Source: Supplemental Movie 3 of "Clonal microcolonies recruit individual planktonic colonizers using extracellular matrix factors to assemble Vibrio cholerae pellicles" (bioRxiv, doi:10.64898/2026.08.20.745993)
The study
The authors film V. cholerae at the surface of thin liquid layers, where the bacteria form pellicles (communities at the air-liquid interface), and test which cell-surface and secreted components matter for single cells joining them.

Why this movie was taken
It compares two mutants after purified Bap1Δ57aa protein was added to the culture. Bap1 and RbmC are secreted adhesins; Bap1Δ57aa lacks one hydrophobic loop. Both strains lack Type IV MSHA pili (ΔmshA). Left panel: ΔmshA ΔrbmC Δbap1, which makes neither adhesin. Right panel: ΔmshA ΔvpsL, which does not make the polysaccharide VPS. Cells carry mNeonGreen (label in frame), shown in white on black. Spinning disk confocal at the air-liquid interface; the methods give about 33 frames per s for such high-speed movies. The printed clock runs from 00:00:00 to 00:00:14, read here as 14 s. Scale bar 10 µm. Culture age is not stated for this movie (1 h or 3 h in the methods).

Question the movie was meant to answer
How do single cells of each mutant behave at the air-liquid interface when Bap1Δ57aa is supplied?

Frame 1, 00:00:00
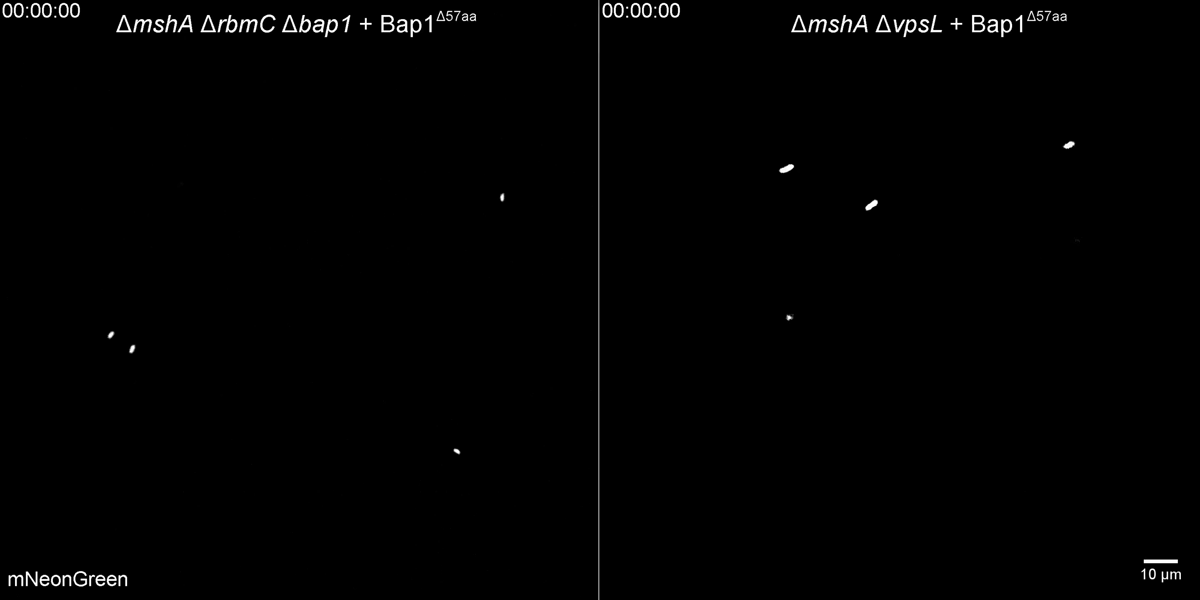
Single *Vibrio cholerae* cells lie in or near the focal plane of the air-liquid interface, about four per panel. They are sparse and form no pellicle, so each cell's behaviour can be read without crowding by neighbours.

*V. cholerae* is a curved rod driven by one polar flagellum. In other work, MSHA pili help it engage solid surfaces, VPS forms the matrix scaffold, and Bap1 and RbmC bind VPS and anchor biofilms. Bap1's 57-amino-acid loop contributes to sticking to some surfaces; whether the protein works at the air boundary without it is part of what is being probed.

Deleting mshA removes the pili from both strains. The ΔrbmC Δbap1 cells can still make VPS, so added Bap1Δ57aa is their only one of these two adhesins. The ΔvpsL cells lack VPS but keep their own bap1 and rbmC genes, so they test whether adhesin can hold a cell without its polysaccharide partner.

mNeonGreen marks the cell bodies, not the adhesin or VPS. Three ΔvpsL cells look longer than the adhesin mutants, and a fourth is dim, probably out of plane or tilted. Differences in growth stage, tilt or display scale could explain the lengths. One frame cannot separate swimming cells from held ones; displacement will.

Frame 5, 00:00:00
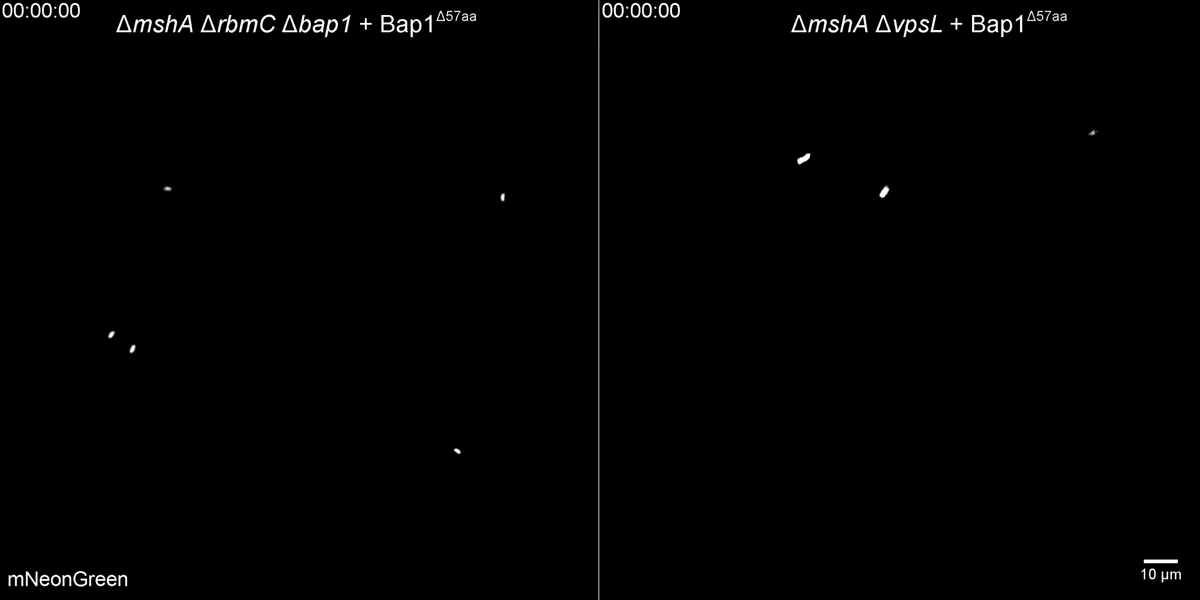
The two mutants now separate: the ΔrbmC Δbap1 cells are held, whereas the ΔvpsL cells travel. With the clock still on zero, four ΔrbmC Δbap1 cells keep both position and angle, while a fifth brightens as it moves about 4 µm into focus. That moving neighbour argues against simply still liquid and suggests that the four are tethered, probably by Bap1Δ57aa bridging their VPS to the interface. Neither molecule is labelled, so the link is inferred.

The three bright ΔvpsL cells move roughly 5.5–8 µm, about 45–65 µm/s if these frames were taken at 33 per second, plausible for swimming: in other work *V. cholerae* averages about 94 µm/s in sodium-rich buffer and less when sodium is low [PMC8478464]. Two change apparent angle and curvature, as expected if flagellar rotation makes a curved body roll and wobble. All visible ΔvpsL cells head broadly the same way, so flow cannot yet be excluded, although their unequal speeds fit individual swimming better than uniform drift. One fades while moving and the dim fourth disappears, supporting its out-of-plane reading: these cells are not fixed at the interface.

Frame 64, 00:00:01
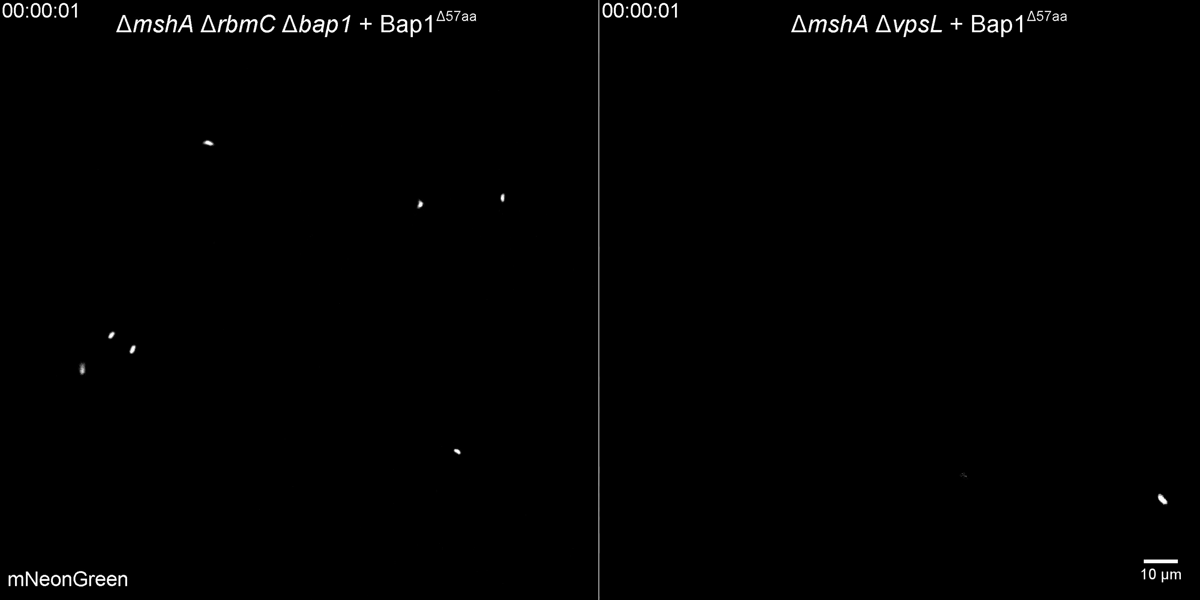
The ΔrbmC Δbap1 cells divide into a held group and a swimming one. The same four cells keep their place and angle for nearly two seconds. An untethered rod this small would probably turn visibly from Brownian motion alone in that time, so they seem gripped along the body or at several points, rather than pivoting on a flagellum. Binding of Bap1Δ57aa to VPS would fit.

The fifth cell doubles back and fades almost at once, so coming into focus did not mean capture. Others enter and leave along curved paths at about 50–70 µm/s, one sweeping through a U-turn while the held cells beside it stay put. Only self-propulsion explains such turns in liquid that leaves neighbours undisturbed, so these visitors are swimming. Three newcomers are in focus at the end, including one near the held pair.

No ΔvpsL cell stays. The earlier ones run on along nearly straight tracks and dim out of the focal plane within about 0.6 s, and the field empties. One bright and one faint cell then arrive on quite different headings, which makes a single carrying flow unlikely. Supplied adhesin therefore does not visibly retain these cells without VPS, though few were sampled.

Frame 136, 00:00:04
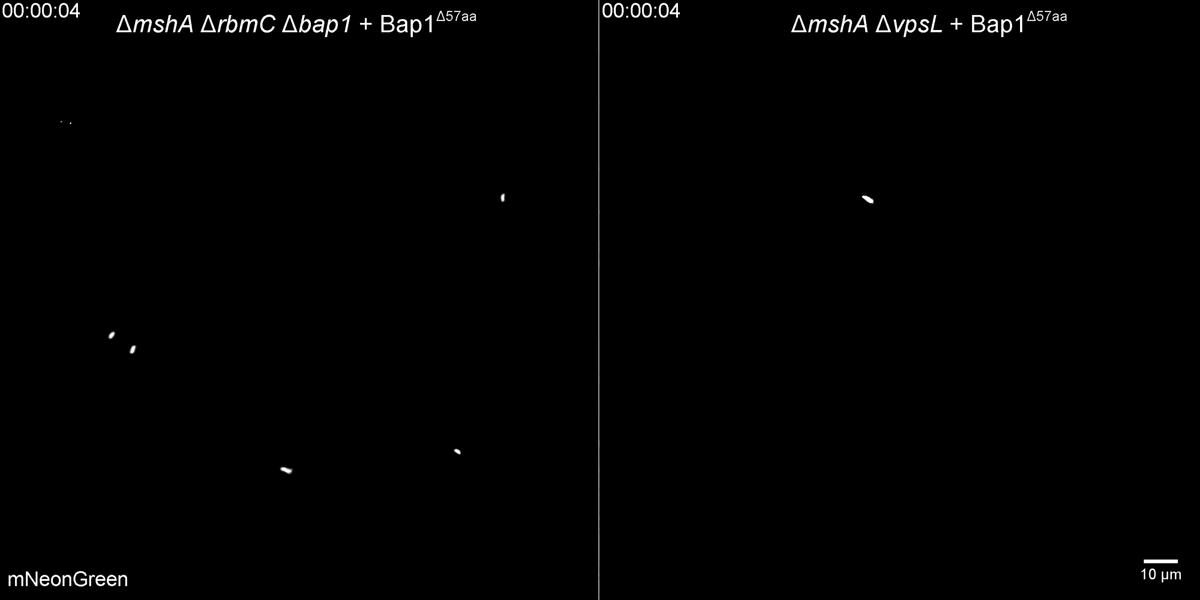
The four ΔrbmC Δbap1 cells stay held for another two seconds, about four in all, without visibly turning or moving apart. Such persistence while other cells swim past fits durable attachment, probably through Bap1Δ57aa and VPS, better than a swimming pause. None of the three newcomers stays. The one near the held pair swims away, and another travels on through a wide arch for more than a second before fading, so long patrol at the interface still ends without capture. A different cell now lies in focus, with two faint specks elsewhere that may be a cell out of plane. Contact may often fail to bind, or passing cells may carry too little VPS or travel slightly below the interface.

ΔvpsL cells keep arriving, up to about four at once, and none remains. One swims a complete circle about 14 µm across in a little over a second, and others turn through half circles, mostly bending the same way. That is how flagellated cells swim beside a surface: *E. coli* also circles preferentially in one sense at an air-liquid interface [PMC5822344]. These cells therefore run along the interface without being caught, so their departures are not for lack of visits.

The new ΔrbmC Δbap1 cell is about as long as the ΔvpsL cells, so the earlier length difference need not reflect genotype; tilt, growth stage or motion blur could produce it. The held cells' short outlines also leave tilted, end-on attachment possible, tempering my earlier reading of grip along the body.

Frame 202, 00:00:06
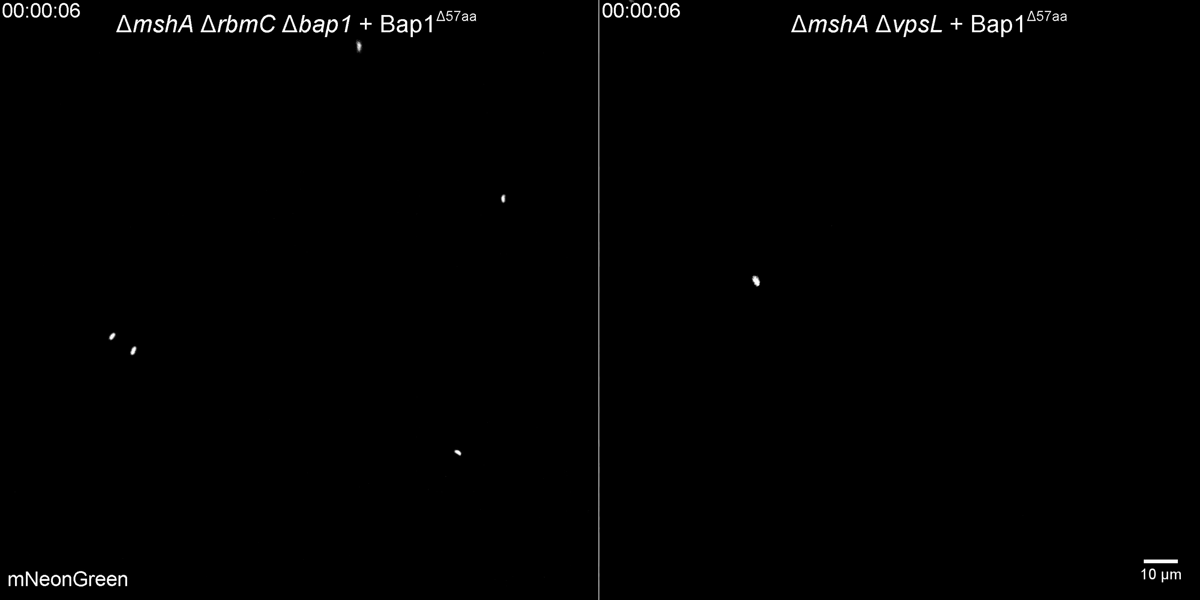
The four ΔrbmC Δbap1 cells stay held, now for about six seconds, each keeping its angle. They tremble together by a fraction of a micrometre, back and forth several times a second, while their spacing holds to a few hundredths of a micrometre. The liquid surface or sample is probably vibrating, and the cells ride on it as if fixed to one sheet; no individual bond appears to slip.

Around them, unattached cells still swim through. The longer visitor turns by more than a right angle and fades. Another comes into focus, spirals through more than one full turn along some 40 µm of path, then dims within a second. It probably swims along or just beneath the interface without binding. Capture thus looks much rarer than approach, perhaps because passing cells carry too little VPS or meet the interface wrongly.

ΔvpsL cells also keep visiting, and the field empties before another enters. One covers about 27 µm in half a second, a good swimming speed. Another stays near the field's edge for about half a second, but it glides and turns throughout, so it is not attached. Retention, rather than arrival, still separates the strains.

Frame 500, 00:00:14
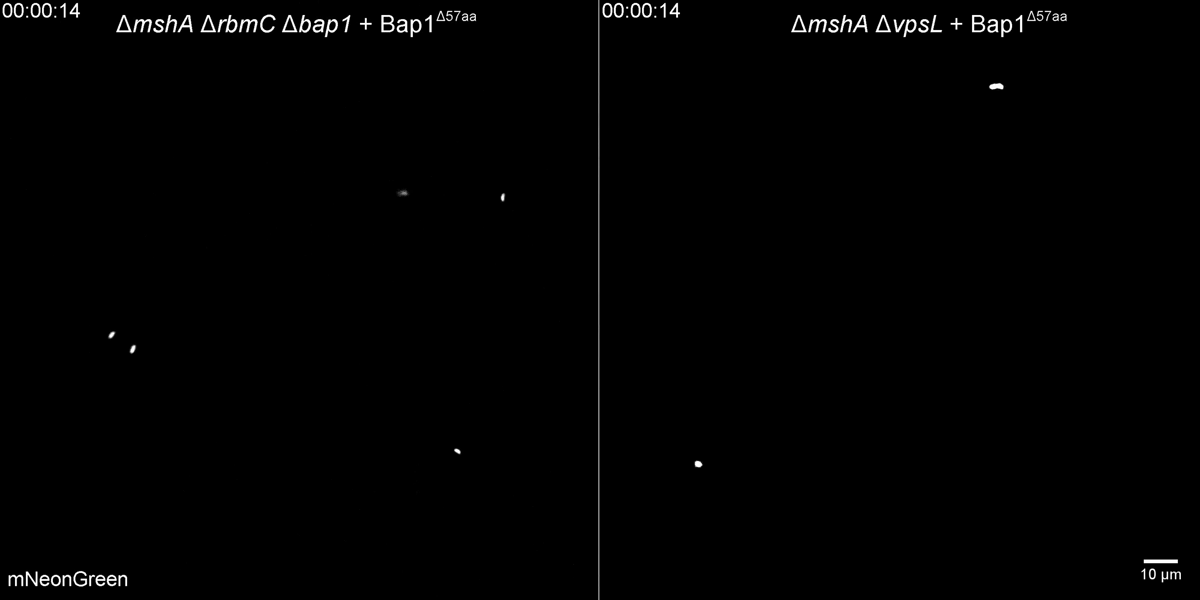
The four ΔrbmC Δbap1 cells remain held to the end, nearly 15 seconds in all, with none detaching. Each keeps its angle to within a few degrees, and after all the shared trembling they finish within about 0.1 µm of where they began, so the grip neither creeps nor pivots. Visits become rarer, with none seen for about three seconds, but at about 13 s one swimmer brushes over a held cell and passes on: it neither dislodges that cell nor joins it. The last visitor is still swimming and fading from focus, so I see no new capture; the held cells were bound before filming began.

ΔvpsL cells are busier, up to about six at once. Several loop in one area for one to two seconds, including a long, waisted cell probably near division, and one reverses along its own axis and then circles in the opposite sense, as expected when the flagellum switches rotation near a surface. None of these is held. In the last half second two arrivals differ: a bent cell spins almost in place at three to four turns per second, perhaps on a brief flagellar or polar tether or in a very tight swimming loop, and a compact one, probably end-on, stays put for about 0.4 s until filming stops. Whether either would have stayed cannot be judged.

The contrast suggests that Bap1Δ57aa can hold VPS-producing cells without its loop, while adhesin without VPS gives no lasting retention here. Without a no-protein control in this movie, the added protein's role remains inferred.

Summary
*Vibrio cholerae* cells reach the air-liquid interface in both mutants, but only some ΔrbmC Δbap1 cells stay. These cells can make VPS and have Bap1Δ57aa as their only supplied Bap1/RbmC adhesin. Four are already held at 0 s and remain to the end, nearly 15 s, each keeping its angle. They tremble together by a fraction of a micrometre many times, yet their spacing holds to a few hundredths of a micrometre, so the shared interface or sample vibrates and no bond visibly slips. Other cells of this strain swim through at about 60 µm/s along curved paths. One brushes over a held cell at about 13 s without dislodging it or joining, and no new capture is seen.

ΔvpsL cells swim too, at about 50 µm/s. They run, loop and sometimes reverse, with some circling in one area for one to two seconds before leaving. The varied headings, loops and mostly one-sided turning show self-propulsion near a surface rather than carriage by flow. In the last half second one ΔvpsL cell spins nearly in place and another stays put, too briefly to judge. The likely mechanism is Bap1Δ57aa linking VPS to the interface, but neither molecule is labelled.

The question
Some ΔrbmC Δbap1 cells stay fixed at the interface with Bap1Δ57aa, while others swim past; ΔvpsL cells swim along the interface without lasting retention. The movie answers this behavioural question clearly for the cells filmed: the same four cells persist from first frame to last, while every ΔvpsL cell that can be followed departs, apart from the two that arrive just before filming stops.

It answers the mechanism only partly. The result fits a need for VPS and a dispensable loop, but there is no untreated or full-length Bap1 control here, few cells were sampled, and attachment itself happened before filming. Companion movies help: ΔmshA cells with Bap1Δ57aa populate the interface several times more densely than with albumin, and ΔvpsL cells not marked as lacking MSHA pili do attach there, though they rock more than wild type. Loss of VPS alone therefore does not prevent attachment; pili probably offer another route.

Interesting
1. Cells of one genotype differ in fate: four stay, while about twenty visitors leave, even one that touches a held cell. Uneven VPS coating could decide capture. The difference is clear, the cause a guess. Labelling VPS and Bap1Δ57aa while tracking cells from arrival would test it.

2. Held cells neither turn nor pivot for nearly 15 s, suggesting multiple bonds or a stiff grip rather than attachment by a freely turning flagellum. I am fairly sure of the fixed angle but not of the cause; the cells could also be inactive or dead. Flagellar and viability stains, with a non-motile mutant, would help.

3. The two last ΔvpsL cells may show what weak contact looks like without VPS or pili: one spins at three to four turns per second, the other sits end-on for about 0.4 s. A flagellar or polar tether could explain both, but so could a very tight swimming loop and a cell pushing head-on into the interface. I have low confidence until longer films show how such pauses end; adding a flagellar label and a ΔvpsL mutant that also lacks both adhesins would separate these.

